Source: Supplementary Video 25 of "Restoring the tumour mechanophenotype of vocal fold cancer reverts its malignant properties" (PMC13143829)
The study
The authors compare patient-derived vocal fold cancer cells from an early (T1, mobile vocal fold) and an advanced (T3, immobile vocal fold) tumour with non-cancerous human keratinocytes (HaCaT), and test how adhesion receptors and mechanical forces affect their behaviour.

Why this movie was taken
It belongs to a series on movement in dense monolayers, in which each cell type receives control IgG or antibodies blocking laminin-binding integrins (cell-matrix adhesion receptors). Here T1 cells (UT-SCC-11) are on plastic coated with collagen I and fibronectin, in medium with the integrin α3-blocking antibody P1B5 (10 µg/ml). Single greyscale transmitted-light panel, with no fluorescent marker. Incucyte S3, ×20, one image every 10 min for 24 h; the clock at bottom right gives days, hours and minutes (last usable frame 22 h 40 min). Frames are repeated in the file. No scale bar. The authors measured local velocities in such movies by particle image velocimetry.

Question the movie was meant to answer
How do T1 cells in a monolayer move over about a day when integrin α3 is blocked, in speed and in coordination between neighbours, and does this change with time?

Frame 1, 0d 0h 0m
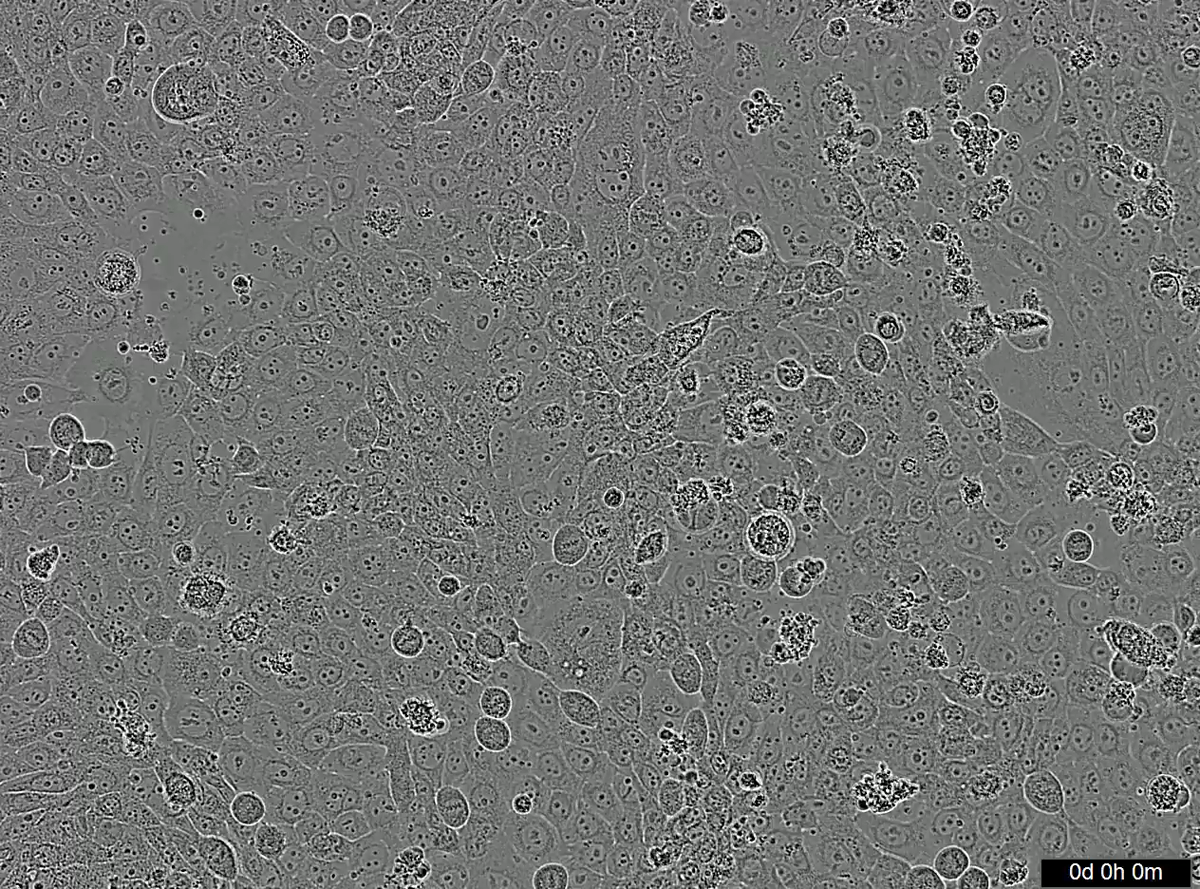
These are early-stage vocal fold carcinoma cells growing as an epithelial sheet, in which each cell pulls on the matrix through integrins and on its neighbours through cell-cell junctions. Movement depends on the balance between traction, junctional coupling and crowding: a packed sheet can jam, or it can flow as coordinated streams. The cells sit on collagen I and fibronectin, which other integrins can bind, but squamous carcinoma cells generally also secrete laminin-332, the main ligand of α3β1. In normal keratinocytes, blocking α3 alone with P1B5 hardly reduces attachment to cell-deposited laminin-332, because α6β4 holds it too; both must be blocked for a strong effect (PMC3341393). P1B5 should therefore remove one grip without detaching the cells. The test is whether this changes speed or coordination.

At the start the sheet is close to confluent: polygonal cells with clear nuclei and nucleoli abut one another. Smooth, debris-dotted patches on the left flank may be thinly covered or cell-free. A larger smooth patch on the right contains dark, nucleolus-like bodies, so it may be a very flat cell and not an opening. Cell size varies widely, and a few very large cells, some apparently multinucleate, suggest failed divisions or fusion. Smooth, refractile round cells are probably in mitosis or loosely attached, whereas granular, blebbed clusters on the sheet look like dying or extruded cells, already numerous at the first frame. Most cells remain spread, so adhesion is broadly intact; one frame cannot reveal motion.

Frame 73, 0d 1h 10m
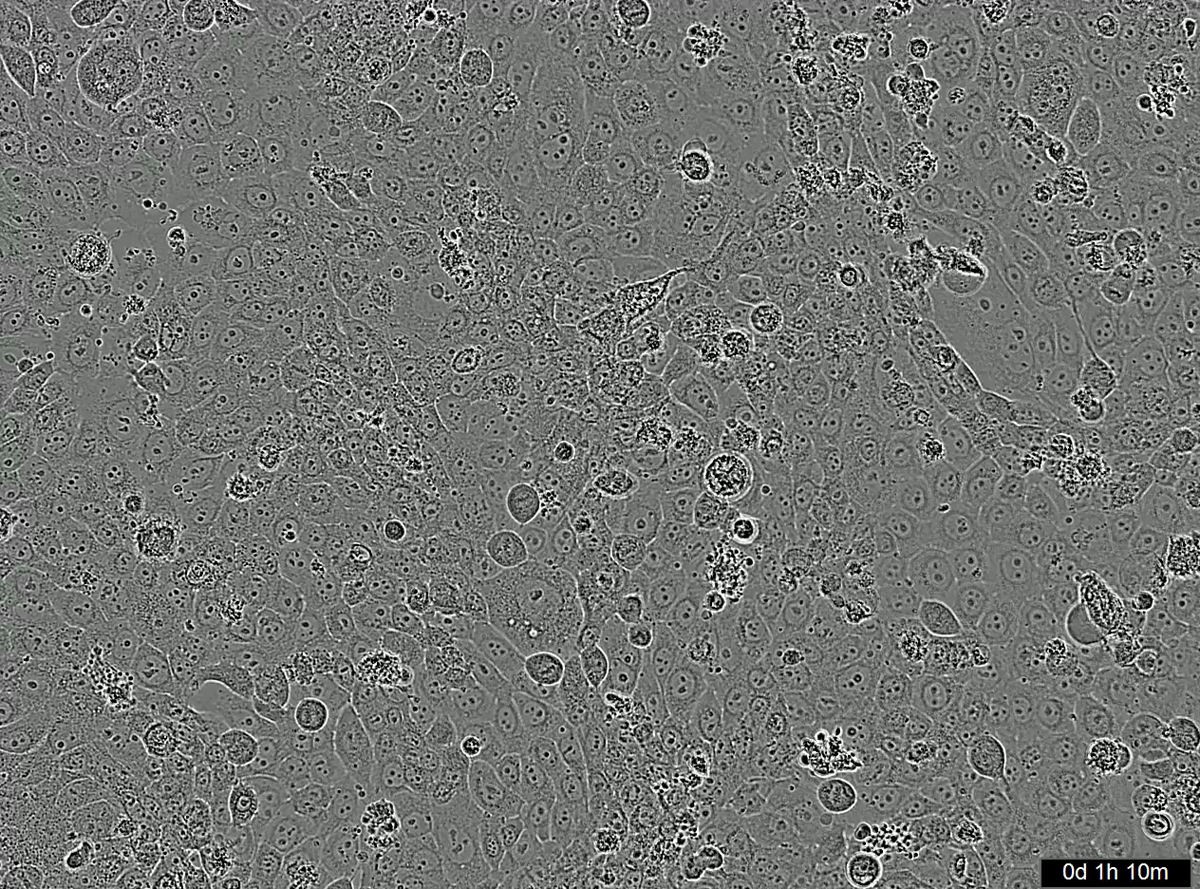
The sheet is fluid enough to rearrange within an hour, so blocking α3 has not frozen it. Most cells shift together by roughly one and a half cell diameters in 70 minutes, although part of this common displacement could be stage drift, which would inflate the measured coordination. Differences between regions are better evidence: cells on the upper left flank move mainly sideways, whereas those lower on the same flank move more toward the upper edge, so neighbouring regions slide relative to each other.

The smooth patches on the left shrink as cells spread around them, but a thin, debris-dotted area persists. The right patch keeps its smooth border and its dark nucleolus-like bodies, so it is more likely a very flat giant cell than a gap. Cells along one of its edges draw into an elongated cord, suggesting tension along that margin.

The touching pair of round cells in the lower sheet are neighbours in mitosis, not sisters: the upper one lengthens with two separating bands at 40 minutes, the lower one cleaves by 50 minutes, and all the daughters flatten by about 1h 10m. A rounded cell to the right of the giant cell also ends as two small daughters, while another newly rounds up at its upper border, probably entering mitosis. Cells therefore divide and re-spread under P1B5. This movie alone, without the IgG control, cannot assign an effect on speed.

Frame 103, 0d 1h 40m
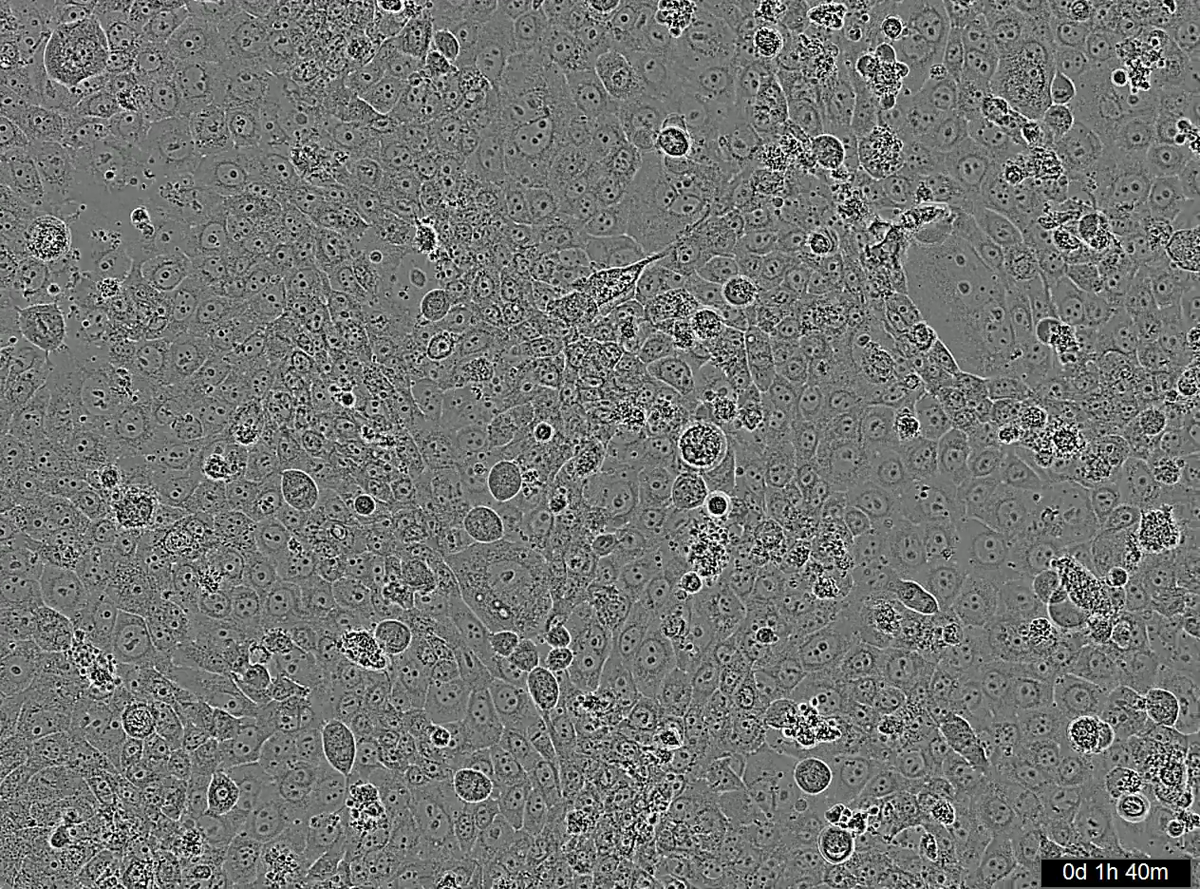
The T1 sheet is moving and still proliferating under P1B5. The rounded cell along the lower border of the giant cell cleaves by 1h 20m into two small daughters, whereas the one that rounded at its upper border stays round. A round cell in the lower left cleaves at 1h 20m too, and in the lower right an oval cell becomes a narrow, flattening pair by 1h 40m. Division therefore completes and daughters re-spread with α3 blocked, probably using other collagen- and fibronectin-binding integrins. Other cells newly round up in the left half, probably entering mitosis.

Most of the field advances by similar steps in one direction, about three-quarters of a cell diameter in 30 minutes, and the loosely attached clusters travel with it. Some stage drift is possible, but it cannot explain the differences between regions: cells on the upper left flank outpace the rest, so real relative motion exists beneath the shared step.

Inside the smooth right patch a large nucleus with dark nucleoli becomes recognisable. The patch is therefore almost certainly one very flat giant cell carried along by the sheet, which is why it does not close. Its neighbours stay stretched along its border.

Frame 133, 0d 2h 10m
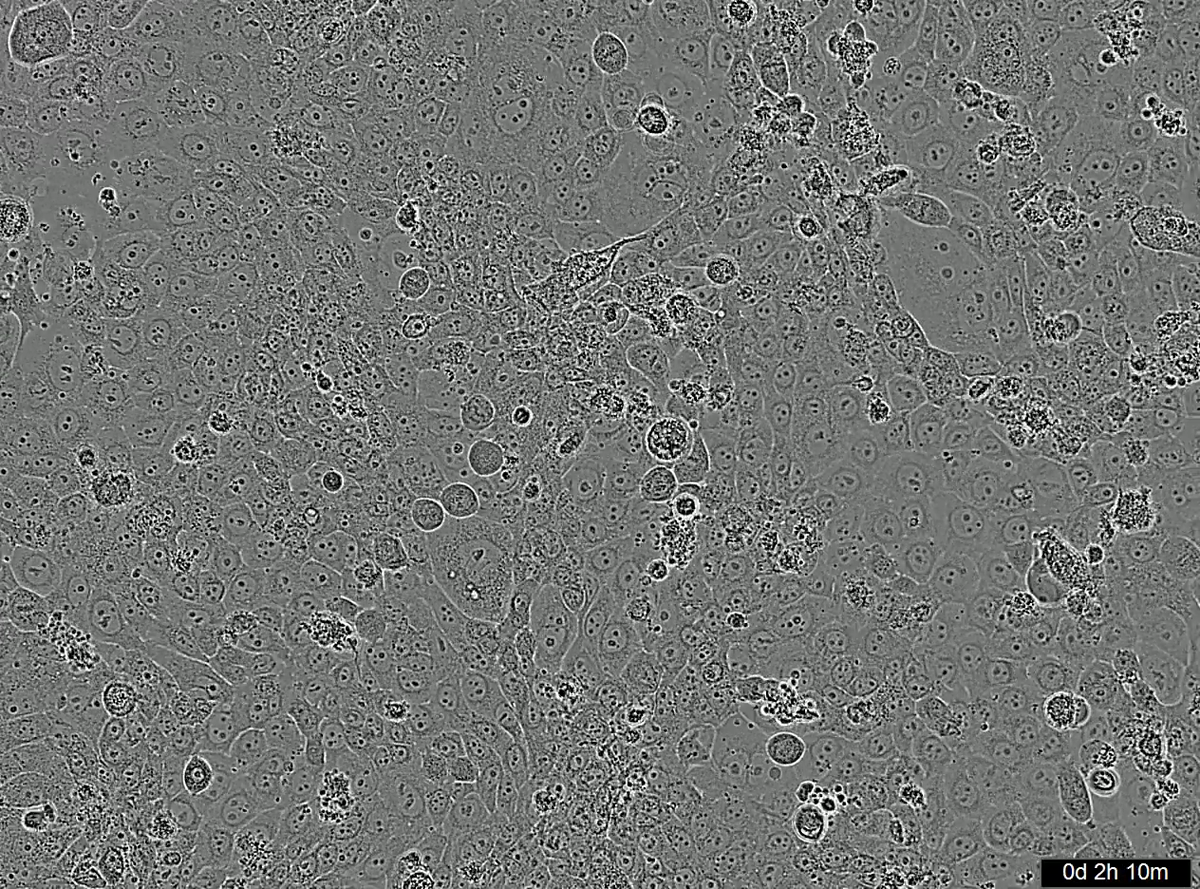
The T1 sheet is renewing itself quickly with α3 blocked, and each division briefly disturbs its local packing. On the right, an elongated cell with separating bands at 1h 40m splits by 1h 50m and its daughters flatten back within about 20 minutes; the pair that divided earlier below it has also blended into the sheet. At least two rounded cells in the left half divide as well. At the upper border of the giant cell, the long-round cell does not divide; instead a neighbour rounds up against it by 2h 10m, so the touching pair is not a pair of sisters. Spindle function, cytokinesis and daughter spreading therefore work in many cells, but some stay round much longer. Mitotic cells probably push on neighbours as they elongate, adding local motion unrelated to sheet-wide flow.

The common displacement continues, but the central sheet advances less toward the upper edge than either flank. Uniform drift cannot explain that difference, so the layer is shearing a little. The flat giant cell on the right moves along without narrowing.

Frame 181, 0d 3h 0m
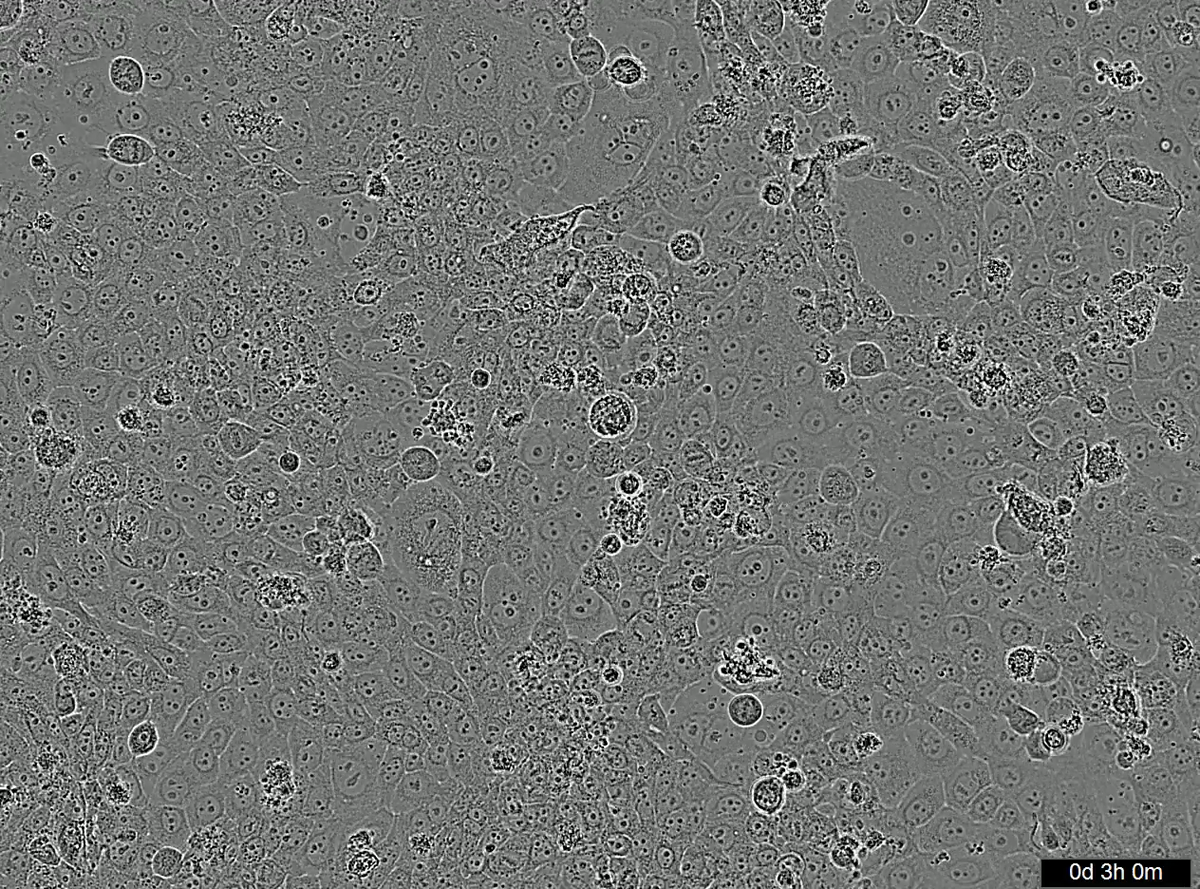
Cells in the T1 sheet now reach opposite ends from the rounded state. At the upper left border of the giant cell, the cell that rounded by 2h 10m cleaves at 2h 30m and is flat by 2h 50m. Just above, a smooth round cell that has stayed round since the start bursts into a blebbed cluster at 3h, which fits apoptosis, perhaps after a stalled mitosis. In other cancer cells, prolonged mitotic arrest often ends in death or slippage (PMC3006339).

On the upper left flank two spread cells round up. One keeps thin processes that look like retraction fibres and shows a metaphase-like plate by 3h, so it enters mitosis while still gripping the substrate. Another cell rounds up between 2h 50m and 3h in the right half.

The sheet keeps moving steadily, with coordination that varies by region. The left and central cells travel mainly along one axis, about one and a third cell diameters in 50 minutes, whereas cells in the lower right move more equally along both. Uniform drift cannot produce that difference, so the layer is shearing gradually, with neighbours probably still coupled through junctions. There is no clear speeding up or slowing.

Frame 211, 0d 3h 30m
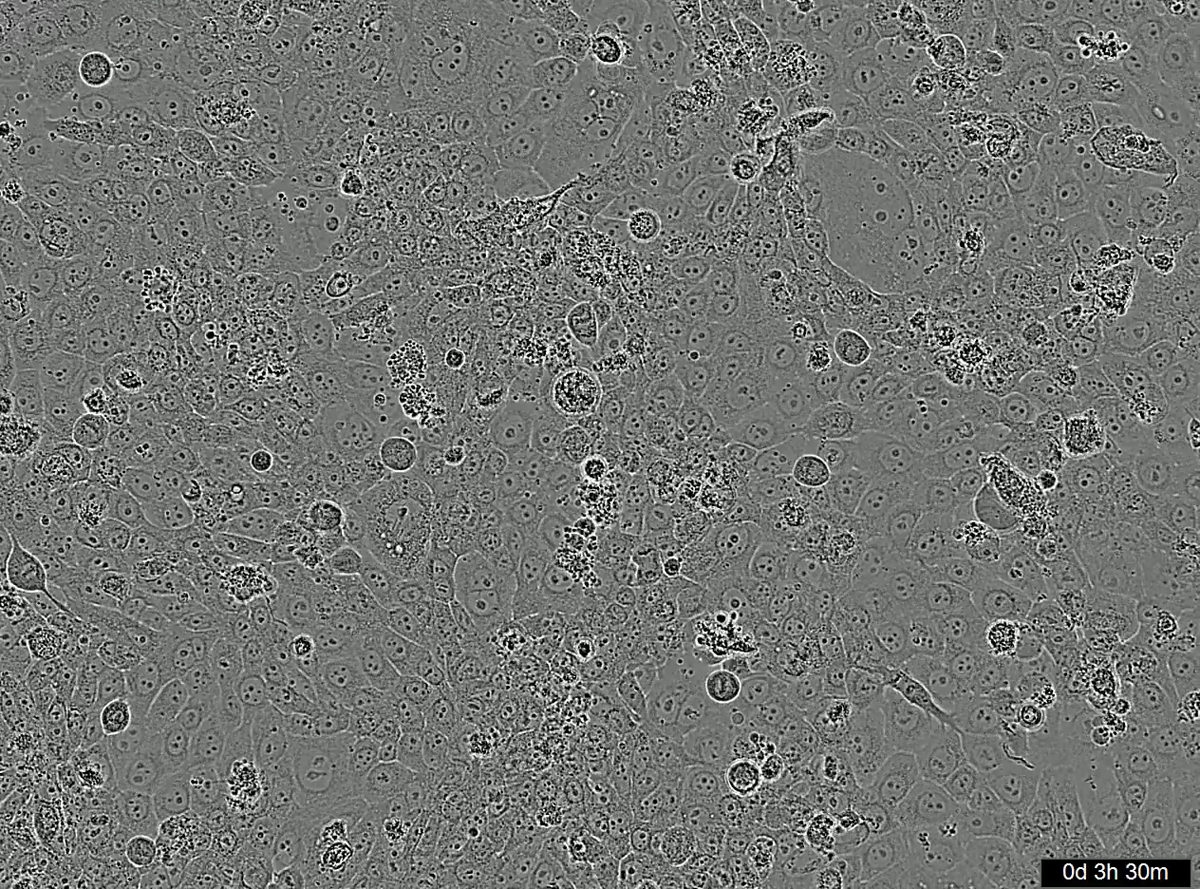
The T1 sheet still flows without jamming while cells divide and die side by side under α3 blockade. Above the giant cell, the neighbour of the cell that blebbed at 3h, itself round for about an hour, breaks into a blebbed cluster by 3h 10m, and a further cluster appears on the left by 3h 30m. The round cell on the giant cell's upper border stays smooth. These fit apoptosis, and the first suggests that cells which linger round may die.

Division continues. The upper-left cell that kept retraction fibres shows two separating bands at 3h 10m and then flattens along that axis, probably as re-spreading daughters. In the lower right, a spindle-shaped cell with tapering ends shows transverse bands from 3h 10m, probably chromosomes of a cell that never fully rounded. Such attached ends suggest that remaining integrins hold dividing cells in place. Two right-half cells complete rounding.

In about 30 minutes most cells shift by roughly three-quarters of a diameter, but direction varies: left-side cells go mainly sideways, central cells diagonally, and upper-right cells mainly toward the upper edge. This shear favours real tissue motion, with no obvious change in pace.

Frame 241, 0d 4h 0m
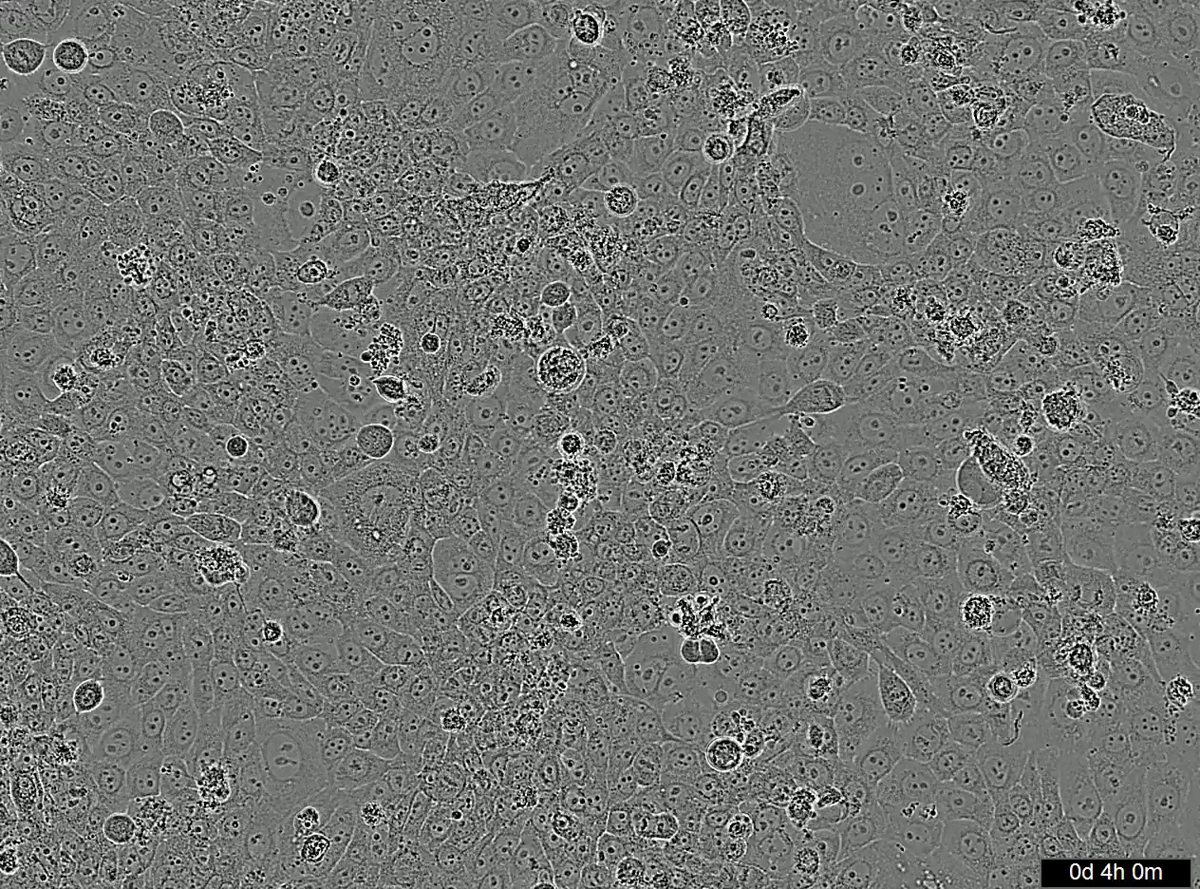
Division remains the fastest visible process in the T1 sheet under P1B5. Two rounded cells in the right half become touching pairs by 3h 40m and have flattened into the layer by 4h. Lower down, a cell with a clear metaphase plate until 3h 40m has cleaved by 3h 50m, and its daughters remain round and closely paired. A cell in the far upper left newly rounds up.

Two cells divide, or prepare to, without letting go of the substrate. A polygonal cell in the right half draws up into a teardrop with a long tail and holds a metaphase-like plate from about 3h 50m; its tail is therefore probably a retained attachment of a mitotic cell, not a sign of independent migration. The lower-right spindle cell thins at 3h 40m and flattens by 3h 50m, as daughters re-spreading along its axis would, though I cannot resolve cleavage. Beside it, a different cell draws up into a second teardrop with a broad, frayed end.

The sheet shifts at a similar pace. Upper-right cells barely move sideways while left-side cells go mainly sideways, so regional shear persists.

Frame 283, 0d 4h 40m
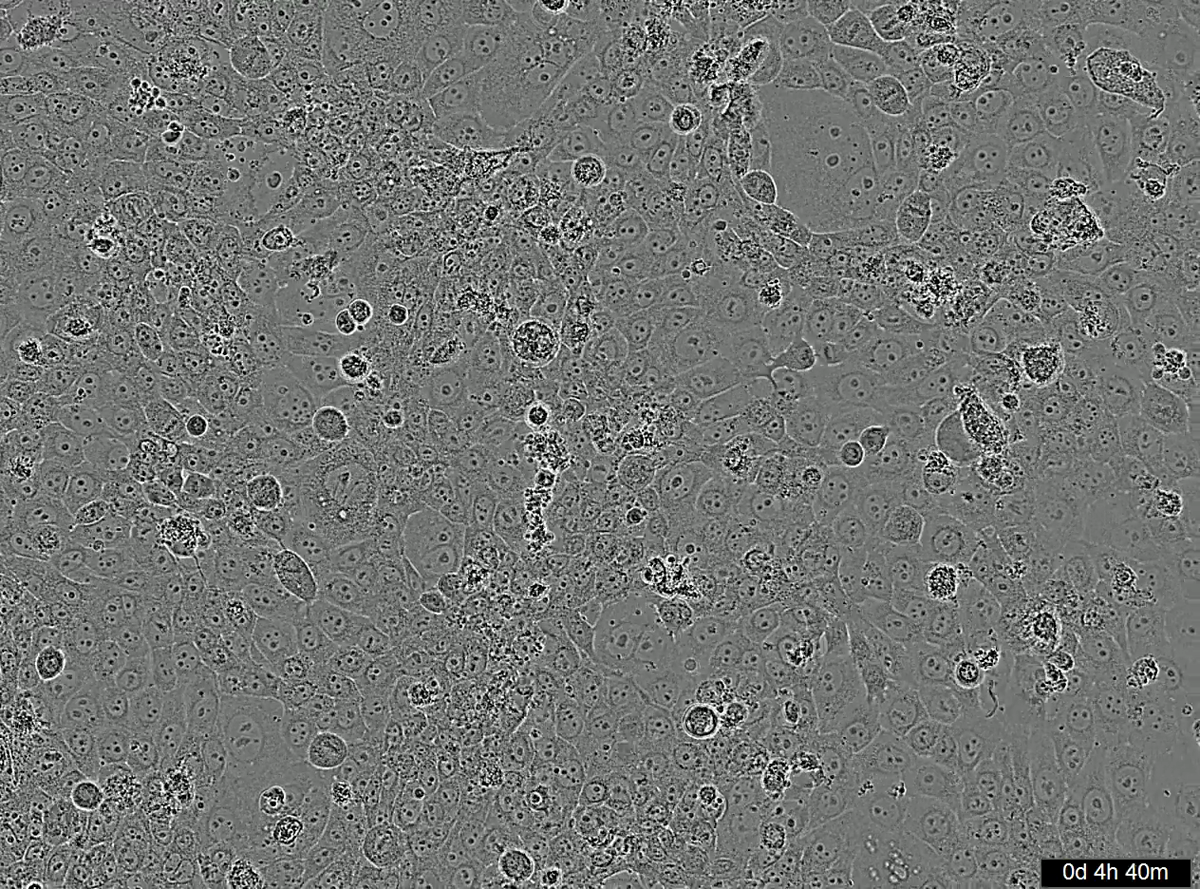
The T1 sheet stays fluid under P1B5 while division and cell loss both proceed. The second, lower-right teardrop shows a metaphase-like plate at 4h 10m, forms two bodies by 4h 20m and merges into the layer by 4h 40m. The right-half teardrop holds its plate until about 4h 20m and separates into two bodies by 4h 40m, its tail still attached, so both teardrops were dividing cells that never fully let go. Another right-half cell cleaves between 4h 30m and 4h 40m. Three neighbours of the flat giant cell round up by 4h 30m, probably entering mitosis.

One cell in the far upper left, fully round for over an hour, becomes three rounded bodies at 4h 20m, which flatten into a granular, spreading patch by 4h 40m. This looks more like a three-way division than apoptosis, though lobed blebbing remains possible. Nearby, another rounded cell bursts into a cluster of dark beads by 4h 30m, the clearer death. Whether blocking α3 contributes cannot be judged from this movie.

Most cells travel about one cell diameter, at a similar pace to before. Left-side cells move both sideways and toward the upper edge, whereas upper-right cells move mostly toward that edge, so shear persists.

